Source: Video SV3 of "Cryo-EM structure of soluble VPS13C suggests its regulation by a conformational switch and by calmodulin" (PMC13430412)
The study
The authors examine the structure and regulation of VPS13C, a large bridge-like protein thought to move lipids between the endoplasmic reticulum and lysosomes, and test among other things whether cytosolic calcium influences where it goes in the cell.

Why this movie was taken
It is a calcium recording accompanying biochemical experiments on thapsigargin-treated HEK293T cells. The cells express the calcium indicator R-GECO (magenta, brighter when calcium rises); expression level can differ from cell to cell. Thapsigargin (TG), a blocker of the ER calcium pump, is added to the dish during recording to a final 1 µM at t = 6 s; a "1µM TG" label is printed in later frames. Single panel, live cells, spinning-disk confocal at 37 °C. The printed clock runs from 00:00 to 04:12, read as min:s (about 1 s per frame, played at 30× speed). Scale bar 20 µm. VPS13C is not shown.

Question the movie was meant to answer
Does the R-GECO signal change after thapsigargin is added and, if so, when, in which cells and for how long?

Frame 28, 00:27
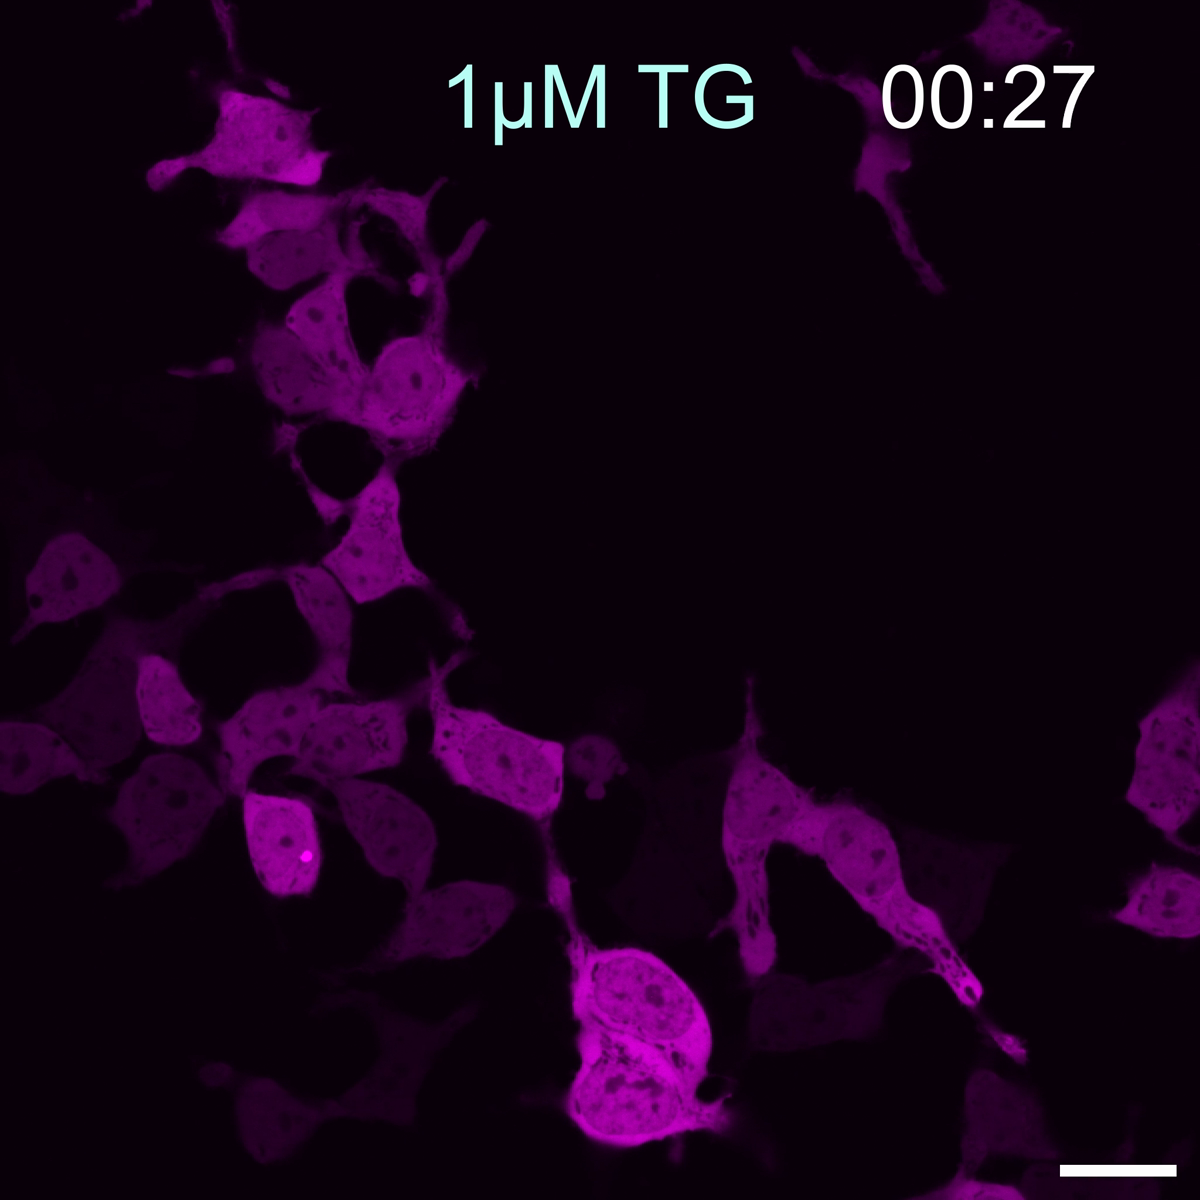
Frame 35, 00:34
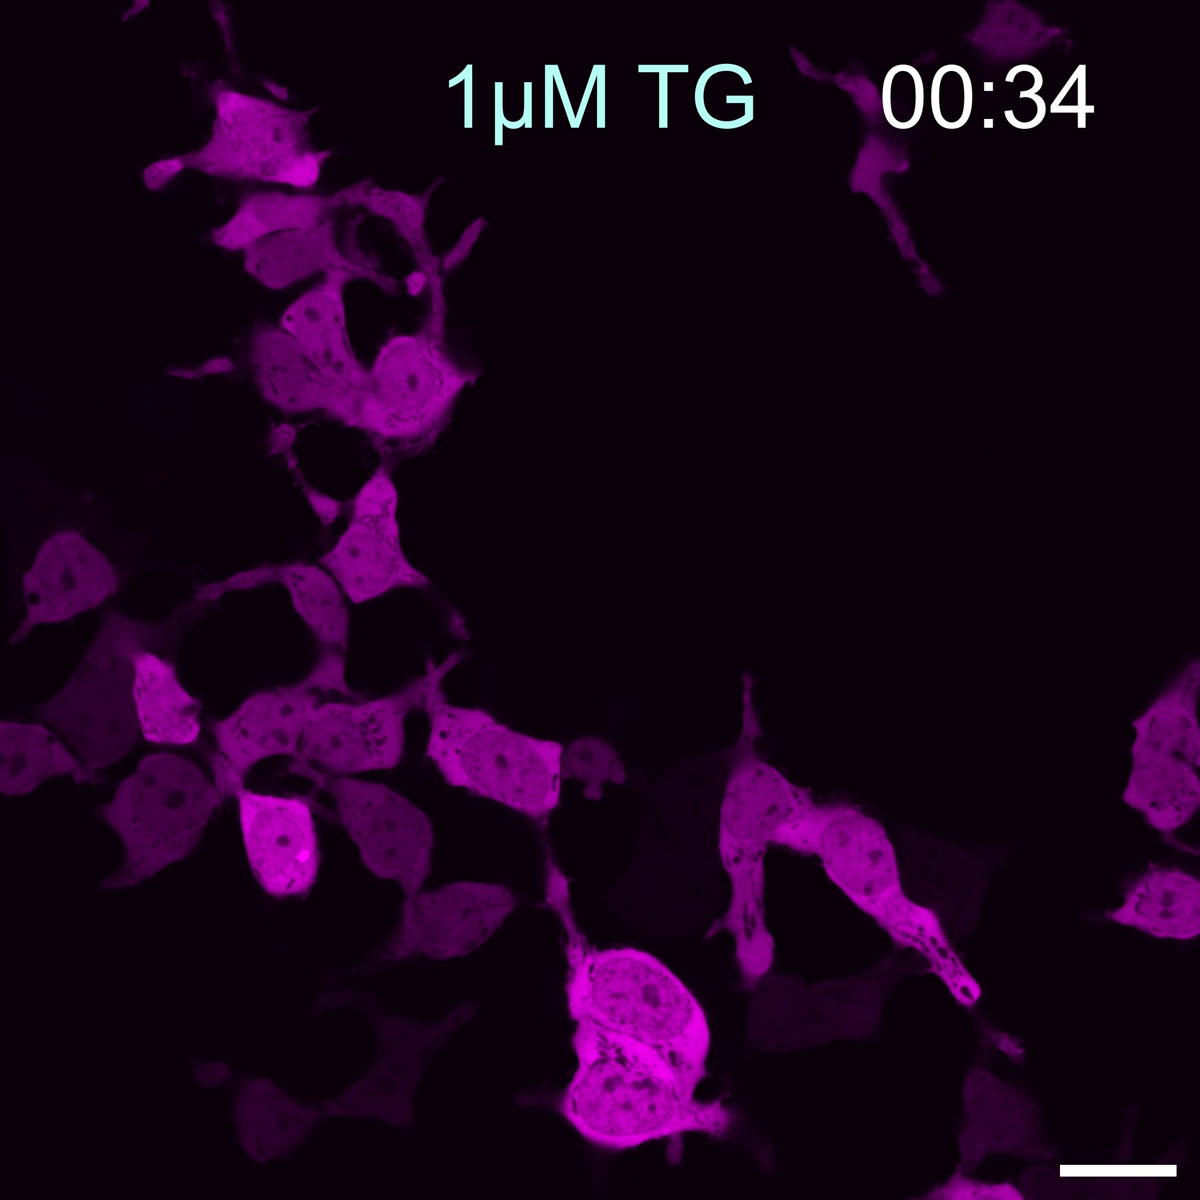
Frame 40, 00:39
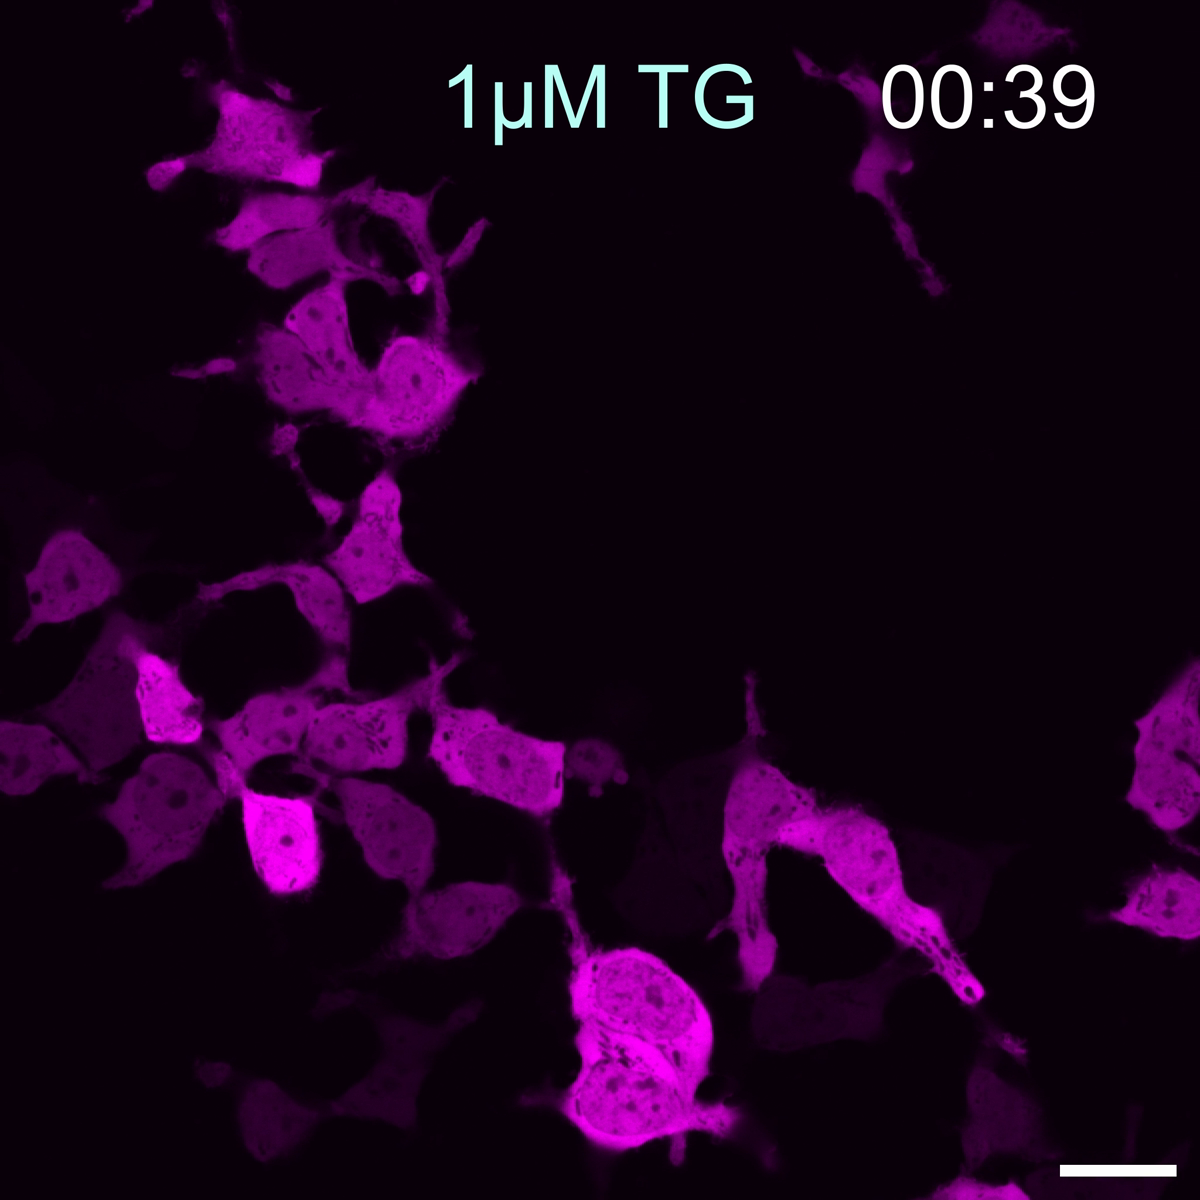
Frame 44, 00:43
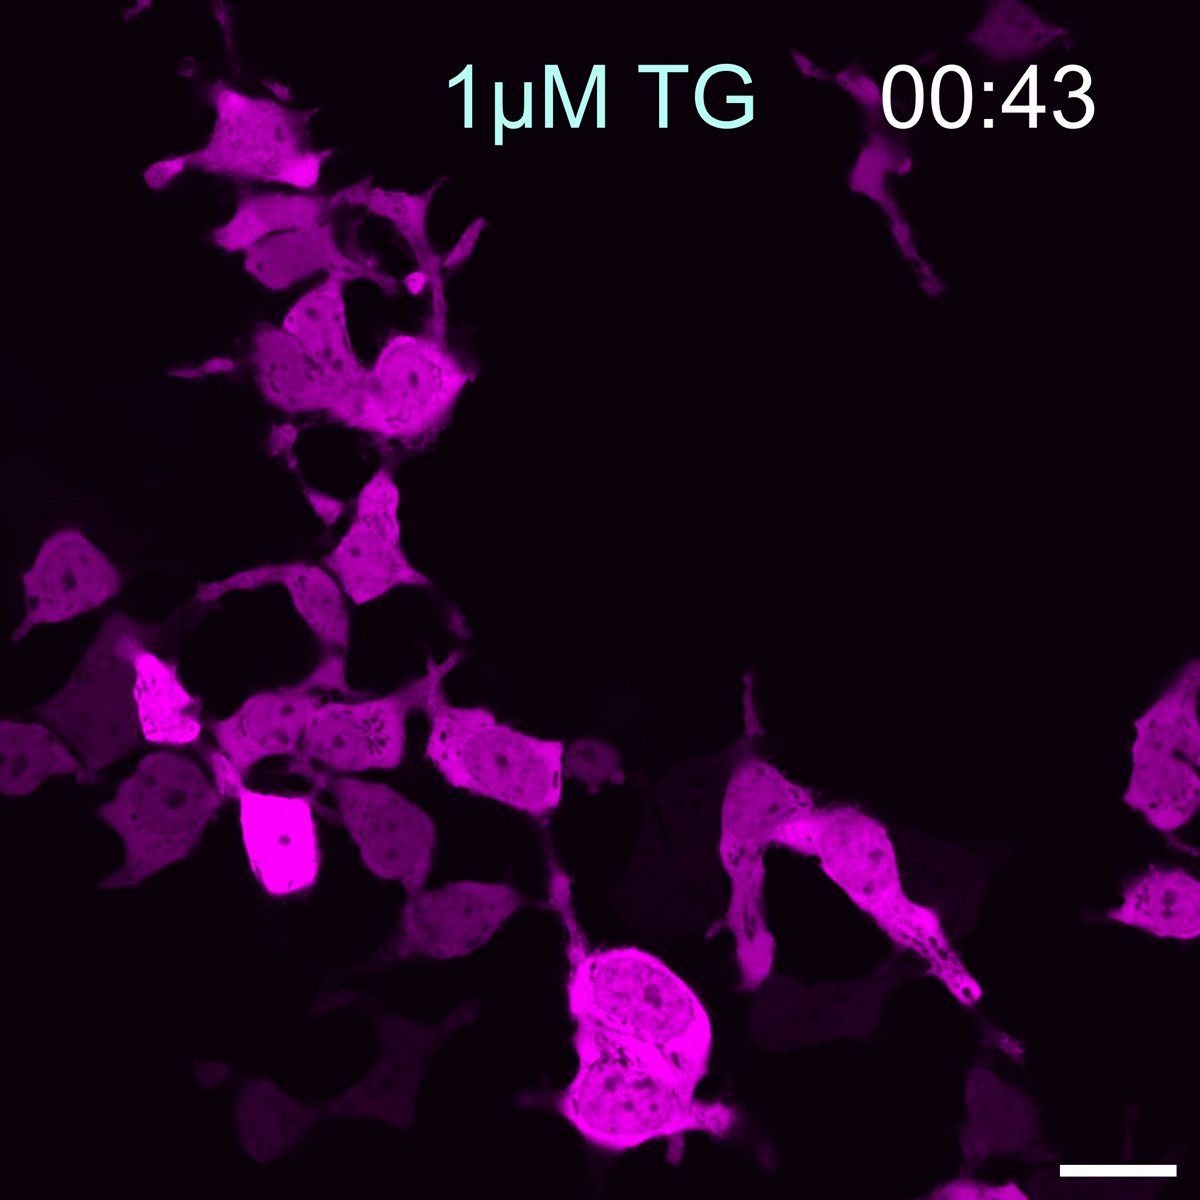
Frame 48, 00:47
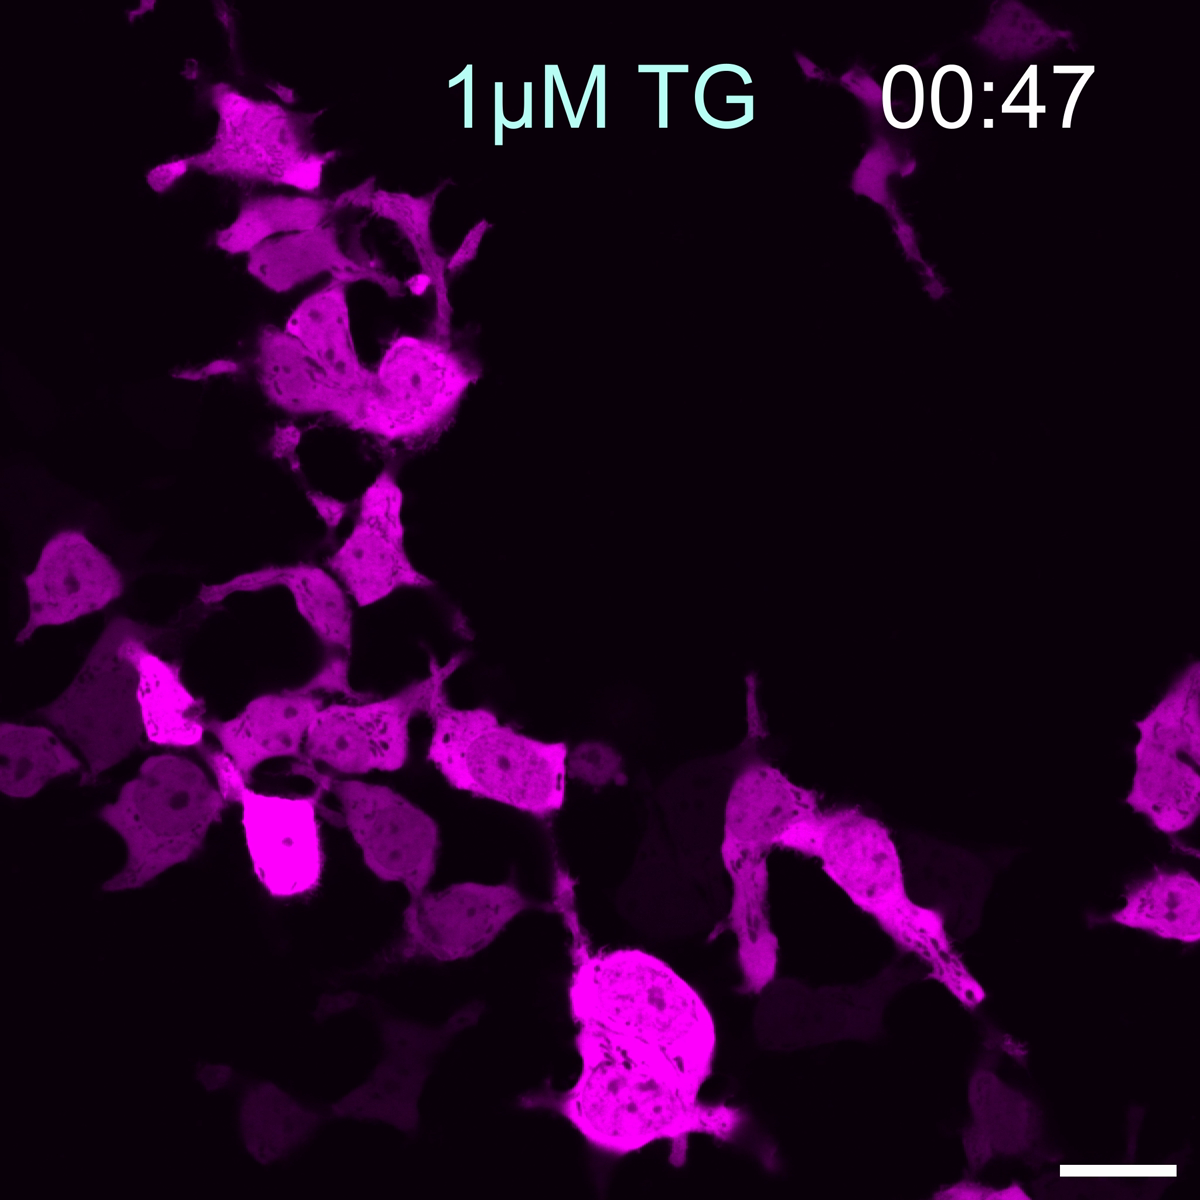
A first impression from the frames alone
Cells with less R-GECO respond earlier, by a larger fold, and recover sooner. Seen: the faintest cells leave baseline at about 00:18-00:20, and one levels off near 00:35. Mid-bright cells reach half of their rise later, and the rounded pair steepens only at about 00:43-00:52 and clears last. The order follows starting signal more than position. Established: a calcium indicator is itself a mobile buffer and can slow transients. Inference: the reporter may be shaping the kinetics it reports, so population averages would mix indicator-limited and cell-limited responses. Clipping and the display scale exaggerate the effect in bright cells, and resting calcium or cell health could covary with expression.

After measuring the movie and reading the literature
Faintest sensor cells show calcium rise sooner
In one recording, all 8 of the faintest sensor-labelled regions reached half of their drug-induced calcium rise before all 15 brighter unsaturated regions, but they did not rise by a reliably larger factor or recover consistently sooner, and why they lead was not tested.

The tests that would settle the cause could not be run: there are no raw data, no calcium-insensitive expression marker, no independent dye and no second HEK293T field. What follows is an association in one field.

Thapsigargin blocks the pump that refills the ER, so calcium leaks out and R-GECO brightens, then dims. The first reader proposed that cells with less R-GECO respond earlier, by a larger fold, and recover sooner, perhaps because the sensor buffers calcium.

Earlier holds for the faintest cells. All 8 faint regions reached half-rise before all 15 other unsaturated regions, median 25 versus 38 s on the clock; 7 of 8 also crossed a 10% increase first. Across the 23, rho is 0.74 and no single region drives it. Among touching unsaturated regions differing over 1.5-fold in brightness, the fainter led in 14 of 15 pairs, so position alone does not explain it. Black level, clipping, glow and focus do not produce this order.

It is not a smooth rule. Above 15 counts the relation is absent (n=14) or, after correcting for position, reversed; there lower cells in the field go first. Pairs involving a saturated cell are at chance, 11 of 20, though clipping distorts them.

The larger fold fails: about 4 in faint, dim and mid-bright cells. One hidden background count erases the overall trend, and among the dimmest 12 fold rises with brightness. Above 15 counts fold does fall with brightness, which is unexplained. Sooner recovery is not a rule: 5 of 8 faint regions halve before all others, but two are late, widths match, and in touching pairs the fainter decays first in only 11 of 21. The rounded pair's late clearing sits behind a saturated peak.

Buffering should act most at high expression and stretch decay more than rise. The data show the reverse: the change lies among faint cells, mainly in the rise. Simple models with assumed parameters agree. SV4, another cell line, does not follow the order. Buffering is therefore unsupported, not excluded. A cell state accompanying low expression, with drug arrival adding the position trend, fits better but is inference; leak and drug entry are known to shape this transient in HEK-293.

Fig. S5C, the paper's plot of this experiment, gives only the mean and spread of 17 cells. Faster signals at lower indicator expression are known for GCaMP6 mice. What remains new is a per-cell onset association in one field. Practically, saturated cells in the posted movie should not be used for fold or decay.

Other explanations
1. Sensor buffering as main cause, about 20%. For: correct sign, survives neighbour pairs, established principle. Against: added buffer should matter most at high expression, yet the trend lies among faint cells and vanishes or reverses above F0 15; my models (0.5-100 uM, assumed parameters) delay half-rise only 3-7 s and half-decay 27-49 s with lower fold, versus an 18 s rise gap (faint vs mid) and about 10 s in median decay; SV4 does not follow. Lower fold within F0>15 would fit buffering. Real sensor concentration is unknown.
2. Drug arrival by position as sole cause, about 5%: real for brighter cells (partial rho -0.90) but contradicted by 14 of 15 neighbour pairs.
3. Chance or field-specific grouping, about 12%: one field, ROIs not fully independent.
4. Display artefact for onset, under 5%: half-rise does not depend on black level; clipping biases the bright cells earlier. For the fold and late clearing of clipped cells: about 85% artefact.
5. Neighbour glow, under 5%: neighbours rise later; gaps read 0-4 counts, though this may feed late shoulders in F2/F3.
6. Focus jolt, under 3%: F0 after/before addition is 0.92-1.06 in faint ROIs.

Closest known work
Nearest: PMC4177405 (opened): lower-expressing Thy1-GCaMP6 mice decay faster than AAV mice, which the authors suggest may reflect lower indicator concentration and weaker buffering. Same theme; differs in neurons, GCaMP, group comparison and decay rather than onset. Left as new here: only a per-cell onset association for R-GECO and thapsigargin, in one field.
PMC10083721 (opened): thapsigargin kinetics in HEK-293; leak and drug entry shape the rise; passages read give no expression correlation.
PMC1800305 (opened): theory of indicators as added buffers.
PMC10659987 (opened): R-GECO 0.2-2 uM in cardiomyocytes, contractility maintained across expression, Fluo-4 kinetics unaffected by R-GECO.
PMC2034355 (opened): lower buffer capacity pairs with faster rise in spines.
PMC7606991 (opened): indicators are buffers; cites prolonged decay in nuclear-filled GCaMP3 cells.
These were read as passages, not whole; absence of the exact result is limited to ten searches.

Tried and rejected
First ROI sets were shifted by a panel title and hit edges; discarded. A few hand-picked pairs, one with a clipped partner, replaced by all touching pairs. Position alone as the cause of the faint cells' lead: rejected by those pairs. Cell area, clipping, glow, focus: do not explain it. Buffer model: wrong shape with assumed parameters, not a disproof.

